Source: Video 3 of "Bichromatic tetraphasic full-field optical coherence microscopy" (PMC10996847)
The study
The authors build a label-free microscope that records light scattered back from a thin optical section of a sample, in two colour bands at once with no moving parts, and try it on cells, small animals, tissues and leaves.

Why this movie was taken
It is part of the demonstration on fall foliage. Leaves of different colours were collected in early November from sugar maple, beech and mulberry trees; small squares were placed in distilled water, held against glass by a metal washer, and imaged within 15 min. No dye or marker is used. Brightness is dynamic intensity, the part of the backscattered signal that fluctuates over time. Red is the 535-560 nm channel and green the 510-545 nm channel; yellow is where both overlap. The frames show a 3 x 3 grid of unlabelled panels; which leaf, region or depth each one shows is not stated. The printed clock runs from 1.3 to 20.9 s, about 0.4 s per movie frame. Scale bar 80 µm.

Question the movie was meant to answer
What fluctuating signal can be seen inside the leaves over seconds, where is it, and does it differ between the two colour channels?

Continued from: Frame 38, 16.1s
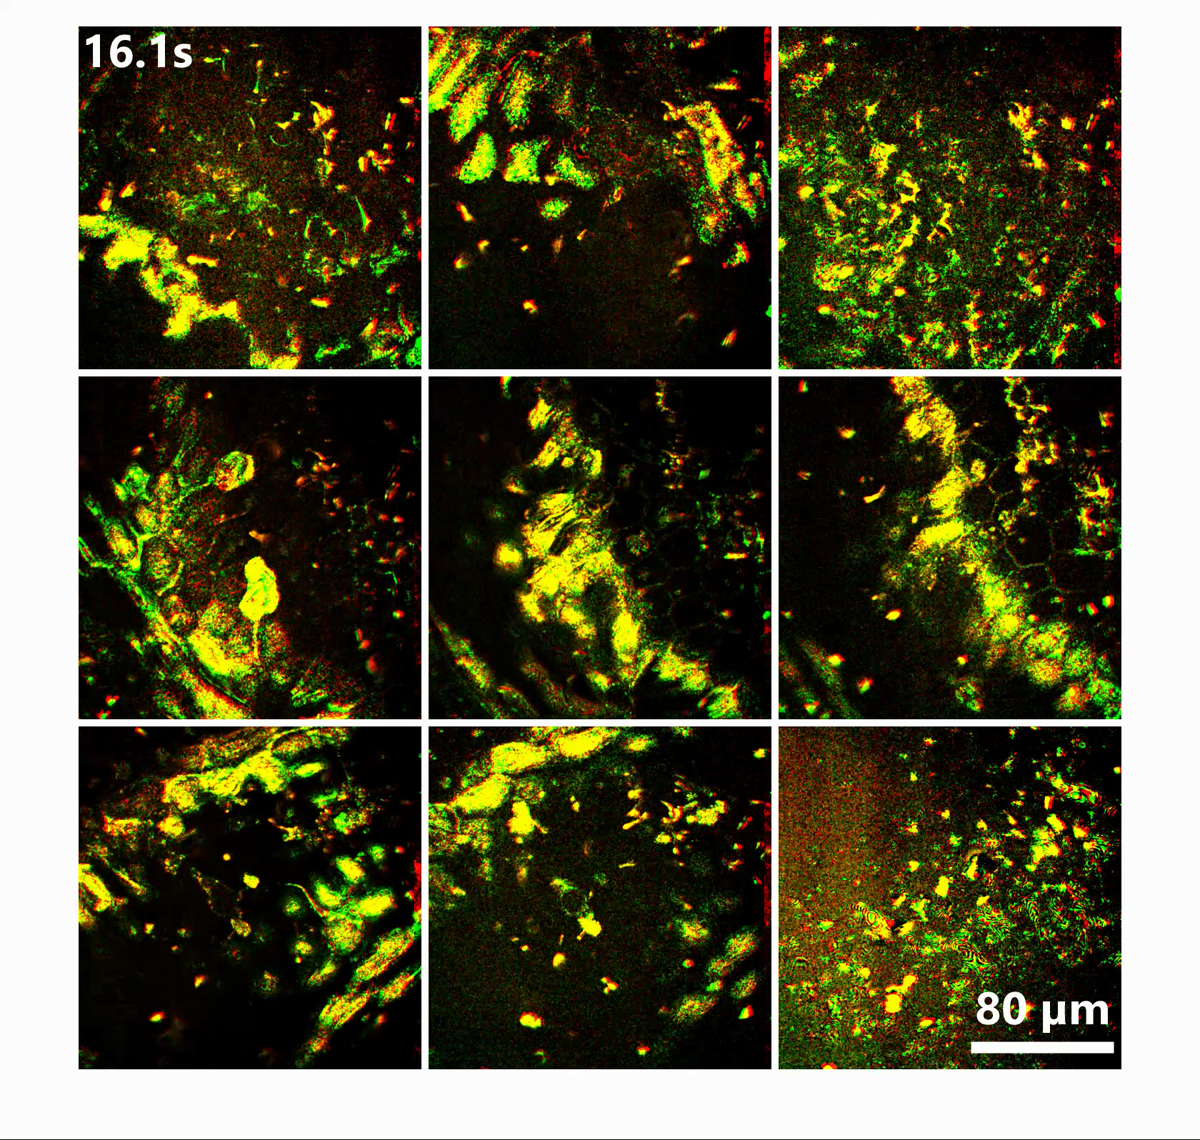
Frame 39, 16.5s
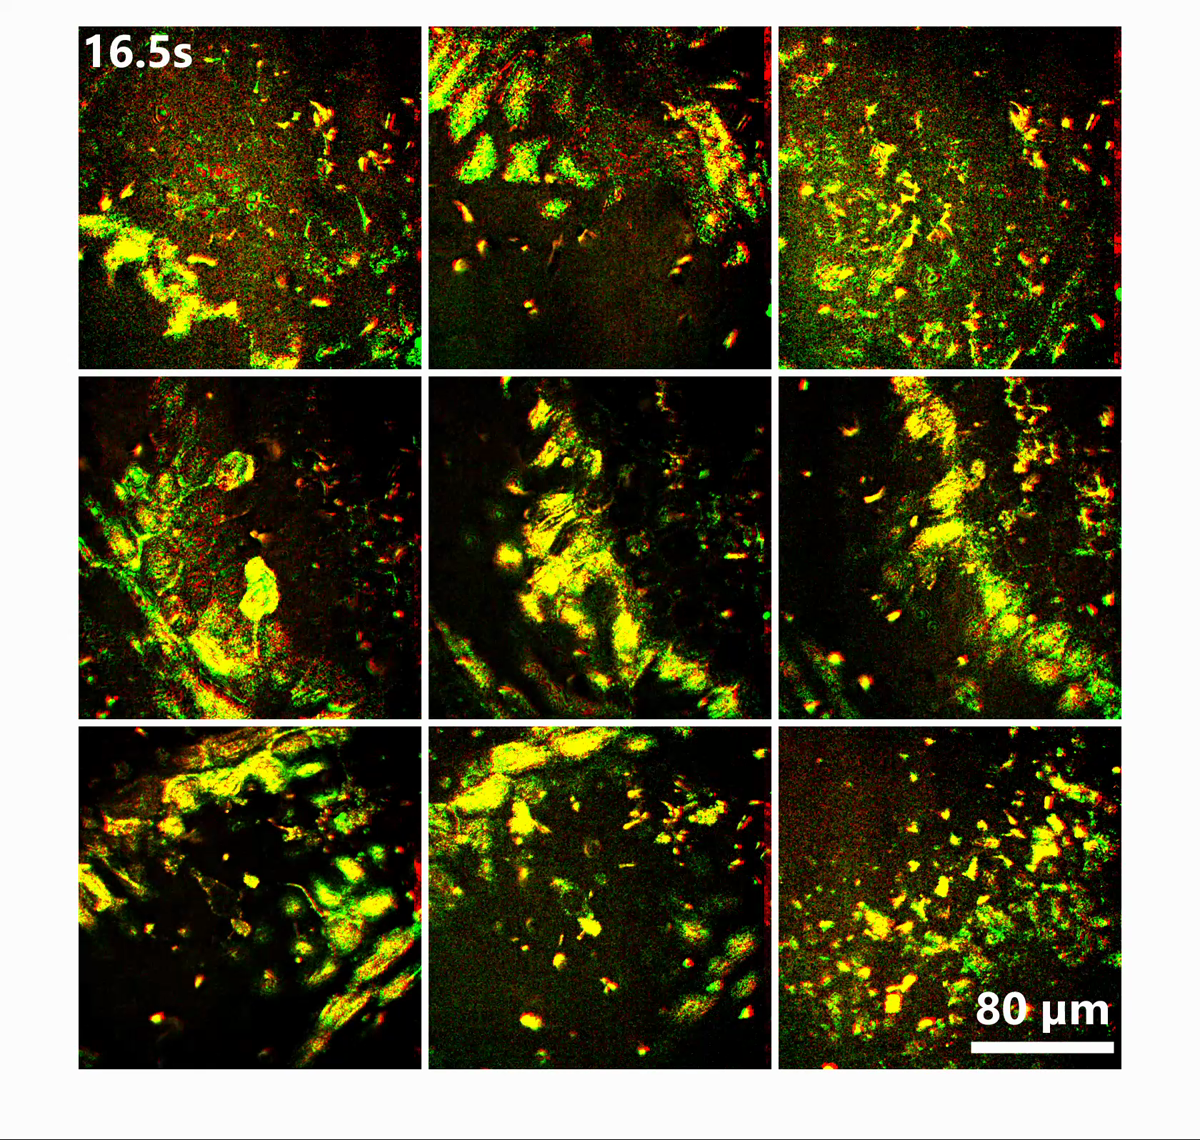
Cells in the bottom row's last region recover their localised signal within 0.4 s: the ringed grain largely clears, the broken patches become grainy again in the same places, and compact inclusions that persisted stand out more fully, with a few rings left along one side. This repeats the earlier cycle and again favours brief displacement of the tissue over cells switching activity off and on. The inclusions are probably plastids or other dense bodies agitated locally, though settling may still add to the signal.

Another piece is disturbed as that one settles. Along the likely vein in the middle row's first region, ringed grain breaks up the rounded cells and the branched network between them, while the bean-shaped body and its strand stay whole. In that row's last region, weak grain doubles the background around the polygonal cells and their edges dim by up to about 40%, but most of each outline can still be traced. Masking or a slight focus shift explains this without any pause in rim motion.

In the second region, the curved strand below the bright cells is still visible as diffuse signal rises. A third grainy body there is down to about a quarter of its starting bright area, so its loss continues.

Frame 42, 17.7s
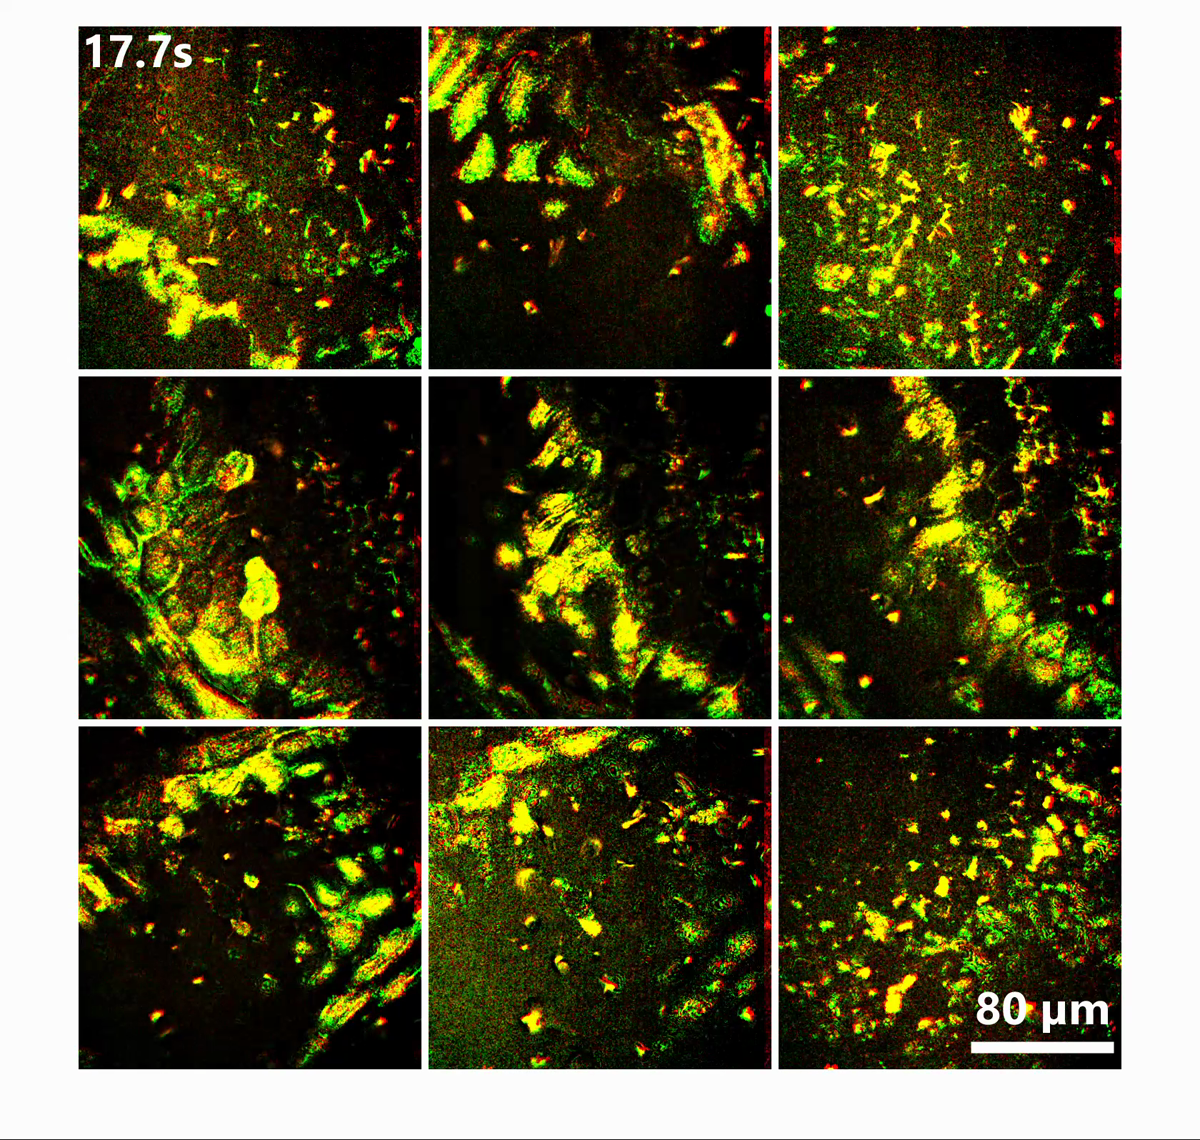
Inclusions in the bottom row's middle region change together over this interval. By 17.3 s the small body beside the bright cells, brightening since before 16.5 s, is more crescent-shaped, a curved inclusion grows again above the dotted ring, and the lower inclusion also looks curved. By 17.7 s that inclusion is a hook and the lowest body is lobed, while ringed grain breaks up the elongated cells. Because several separate bodies change just before and during the disturbance, a common shift or tilt through focus explains them better than independent rotation, which I favoured too readily for earlier shape changes here.

Cells beside the bright tissue in the middle row's last region show their thin polygonal edges at full strength again by 17.7 s, after the weak ringed grain fades. Masking therefore explains their dimming, and a mobile cytoplasmic rim is possible but unproven.

In that row's first region, the ringed grain is gone by 16.9 s and cells along the likely vein reappear with the branched network between them, as they were before 16.5 s. The network, mainly at 510-545 nm, has been there since the start but is now about a sixth dimmer than at first, while the cells beside it fluctuate over a larger area than before. Peripheral cytoplasm or vibrating walls could produce it, and no directed flow is visible.

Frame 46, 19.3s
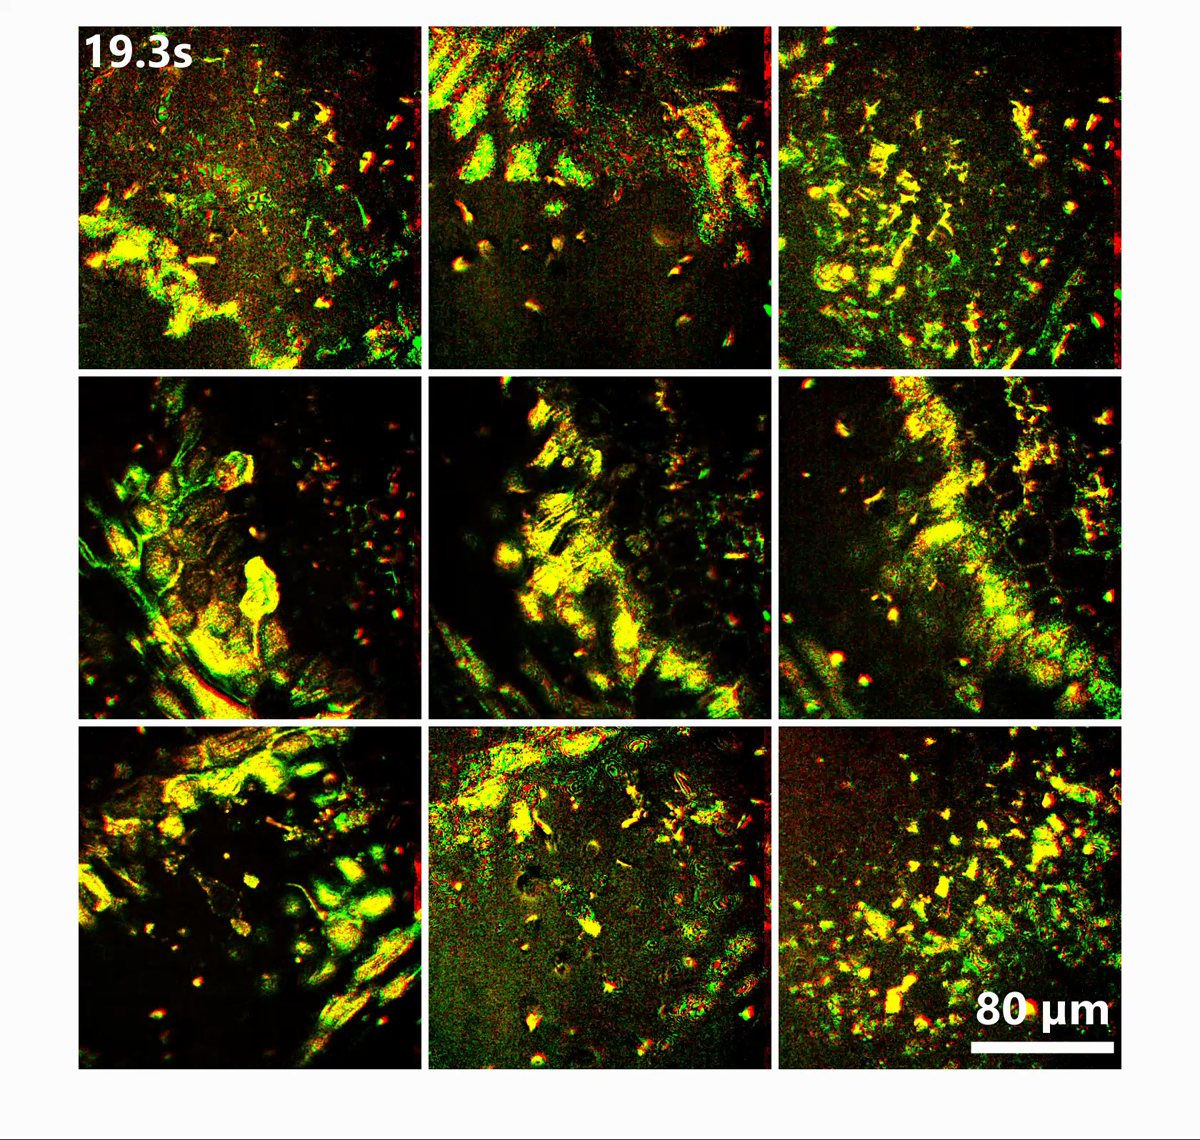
Cells along the likely vein in the middle row's first region keep their internal motion while the diffuse grain around them falls. By 18.5 to 19.3 s, packed, rounded bodies with speckled interiors stand out separately, bounded by the branched network seen since 1.3 s. The network is still mainly in the 510-545 nm channel, while many interiors fluctuate in both. Eighteen seconds of persistence rules out a jolt as its cause; peripheral cytoplasm or slowly moving walls remain possible, and the channel difference alone cannot identify a pigment. Since about 12.5 s the network has slowly dimmed, while cells beside the vein show activity over nearly twice their first area. That exchange suggests the optical section is drifting from the boundaries between cells into neighbouring cell contents, though rising motion inside those cells is not excluded.

In the first region, the bright cell row breaks up under dense grain at 18.1 s and is back in place by 18.5 s, so its cells probably never stopped fluctuating.

Inclusions in the bottom row's middle region change together again: the small body beside the bright cells and the lower hook become dark spots with partial rims, under spreading ringed grain by 19.3 s. This strengthens the case for a shared shift or focus change over loss of the inclusions. In the second region the third grainy body has almost gone.

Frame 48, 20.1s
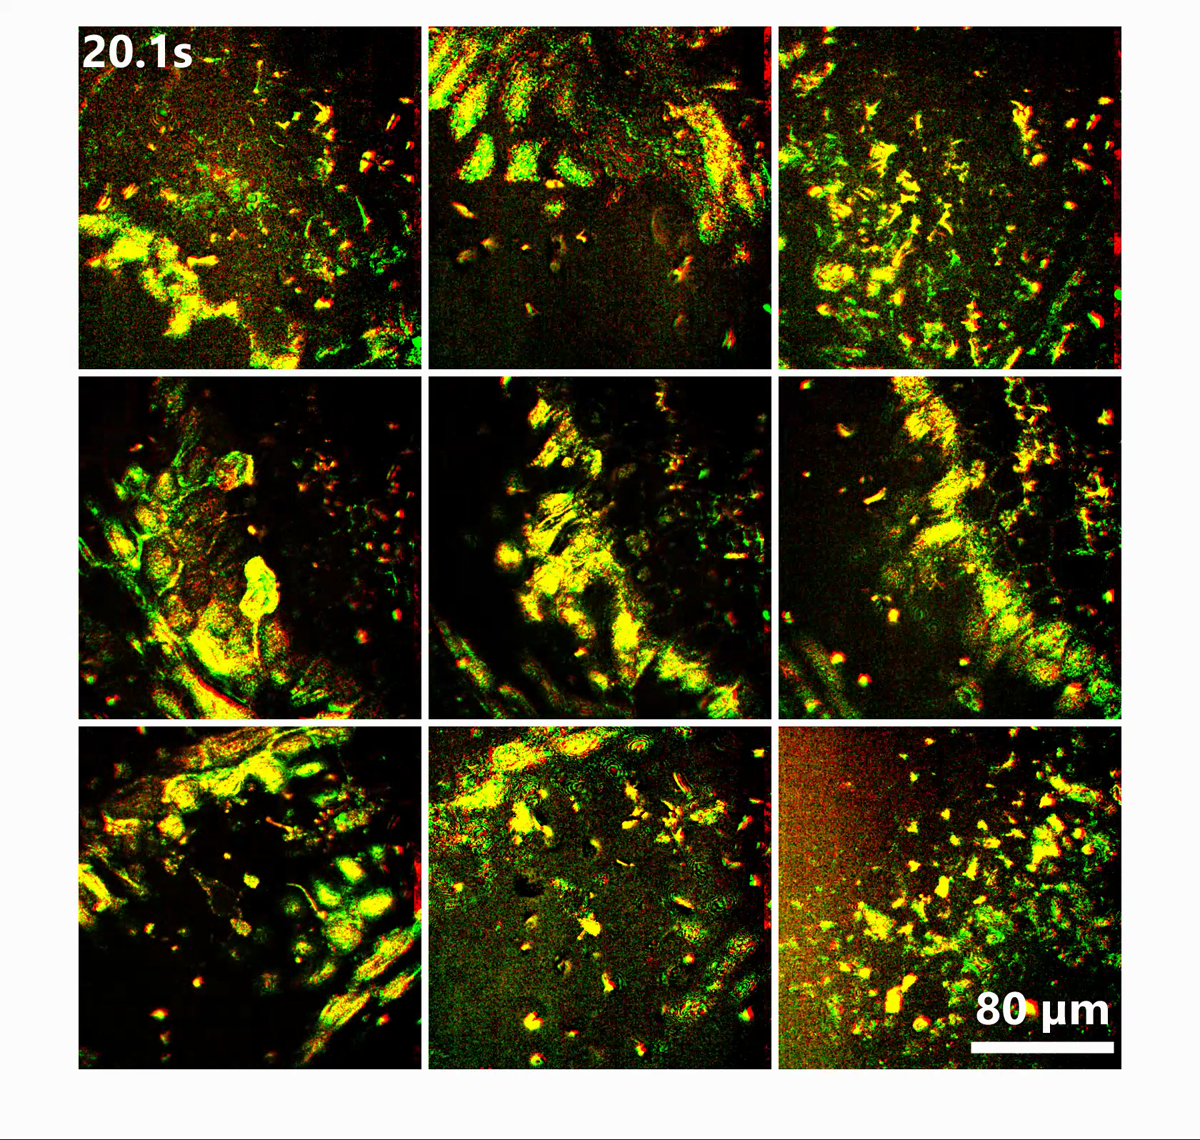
Elongated cells in the bottom row's middle region recover their grainy contents by 19.7 s, when the ringed grain recedes, then partly break into rings again by 20.1 s. Recovery and loss within 0.8 s fit repeated small tissue shifts, not cells switching activity on and off. The small body beside the bright cells stays a dark spot throughout, so passing grain alone does not explain its loss; a focus change or altered reflection from it remains likelier than its disappearance.

In the second region, several small inclusions below the cells dim or change shape together, while a faint oval outline about 25 µm long becomes more complete. A shared shift could reveal that cell or vacuole boundary without new motion inside it.

In the bottom row's last region, a smooth haze, stronger at 535-560 nm, appears by 20.1 s while inclusions hold their places. Having no cellular boundaries, it probably reflects uneven interference or lighting and is no evidence of pigment change.

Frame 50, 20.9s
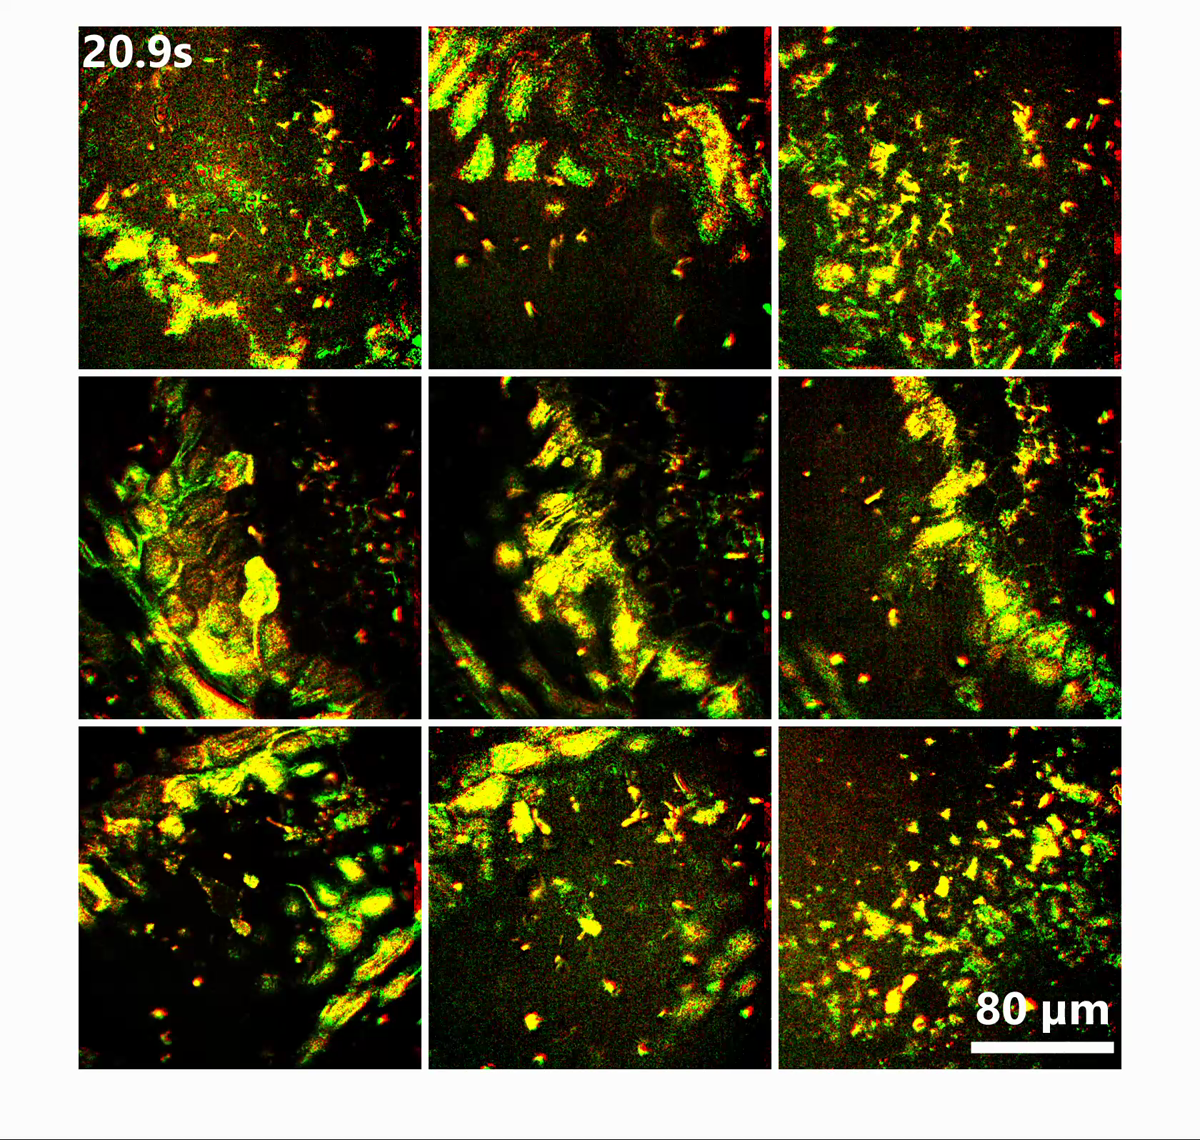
Elongated cells in the bottom row's middle region recover their grainy contents by 20.9 s as the ringed grain clears. The dark spot there mostly fills, with a small bright body back at its side, so the inclusion was probably not lost, supporting a reversible focus or reflection change. In the last region, the haze mostly fades and patches ringed at 20.5 s become grainy again while compact inclusions stay put.

Cells beside the bright tissue in the middle row's middle region show slightly clearer polygonal edges from 20.5 s, without ringed grain. A thin mobile cytoplasmic rim fits, but wall movement still does too. The second region's oval outline shrinks to an arc, so its completeness was brief, and the third grainy body below its cells is gone.

Over the whole movie, fluctuation stays concentrated in fixed cells, edges and inclusions, mostly in both channels, with some structures stronger at 510-545 nm. Two inclusions followed in the middle row's last region moved only about 2 and 5 µm net in 19.6 s. In living Nicotiana leaf cells, organelles average 0.6-1.5 µm/s (PMC4591342) and would cover 12-29 µm on a straight run, so these two were not streaming steadily. Living cytoplasm could still produce the grain, but neither directed streaming nor metabolism is demonstrated, and pigment differences remain unproven.

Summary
The senescing leaf cells show movement of scatterers held within fixed compartments. From 1.3 to 20.9 s, grainy fluctuation stays in packed cells along likely veins, small inclusions and thin cell edges, while many neighbouring interiors stay quiet. That layout fits thin, mobile cytoplasm around large vacuoles, with plastids or other dense bodies jostled in place, as surviving cells or Brownian motion in dead ones could produce. Inclusions turn, dim or become ring-like and often recover. One tilts about 15 degrees at 5.7 to 6.1 s as ringed grain passes, and several in one piece change together around 17.3 s, so a tissue shift or focus change explains many of these events better than independent movement. Ringed grain repeatedly sweeps individual pieces, for example at 2.9, 3.7 and 16.1 s, and cells usually reappear in place within a second. Two regions also change slowly and one way. In the second region, grainy bodies below the cells vanish one after another (almost gone by about 6, 11 and 19 s) and the cell row loses nearly half its bright area. Along the likely vein in the middle row, the branched network dims from about 12.5 s while the cells beside it gain area, nearly doubling over the movie. Slow focus drift would explain both.

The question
Partly. Fluctuating signal clearly lies in cell-sized bodies, inclusions, strands and polygonal edges, most of which persist at 1.3, 6.5, 13.3 and 20.9 s. A set of specks sits at the same places in all nine recordings, so these come from the optics; bright, still reflectors can evidently give this signal without any leaf motion. Most strong structures fluctuate in both channels. The branched network near the likely vein, the third region's straight band and, early on, the first region's patch are stronger at 510-545 nm, so the channels do differ locally. The bands overlap, the channels are offset by about 1 µm toward one margin, and leaf and depth are unstated, so pigment differences cannot be inferred. The frames do not separate streaming from Brownian or wall motion, and show neither directed transport nor metabolism.

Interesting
1. Polygonal cells in the middle row's last two regions have fluctuating edges around quiet interiors throughout. In the last region, where the edges are stronger, their contrast does not rise with passing disturbances, which argues against walls recoiling after jolts. A mobile cytoplasmic rim is plausible, with moderate-to-low confidence, because walls could also vibrate steadily or simply reflect strongly. Faster imaging before and after an actin inhibitor, with heat-killed controls, would help separate these.

2. The first region's patch is more than twice as strong at 510-545 nm at 1.3 and 6.5 s, then dims and loosens by 13.3 s, and by 20.9 s the channels are about equal. Its contents may have dispersed or stopped moving, but focus drift or grain is likelier; confidence is low. The second region's one-way losses raise the same question. Depth stacks with a viability stain could decide.

3. Thin strands in the bottom row's first region, some joining small bodies, keep their shape throughout while their surroundings stay quiet. A similar body and loop sit at the same place in the neighbouring recording, so the two may show one spot at different depths. The strands could be cytoplasmic strands, wall edges or fungal hyphae; I am confident they persist, not what they are. Membrane and chitin stains with depth stacks could identify them.

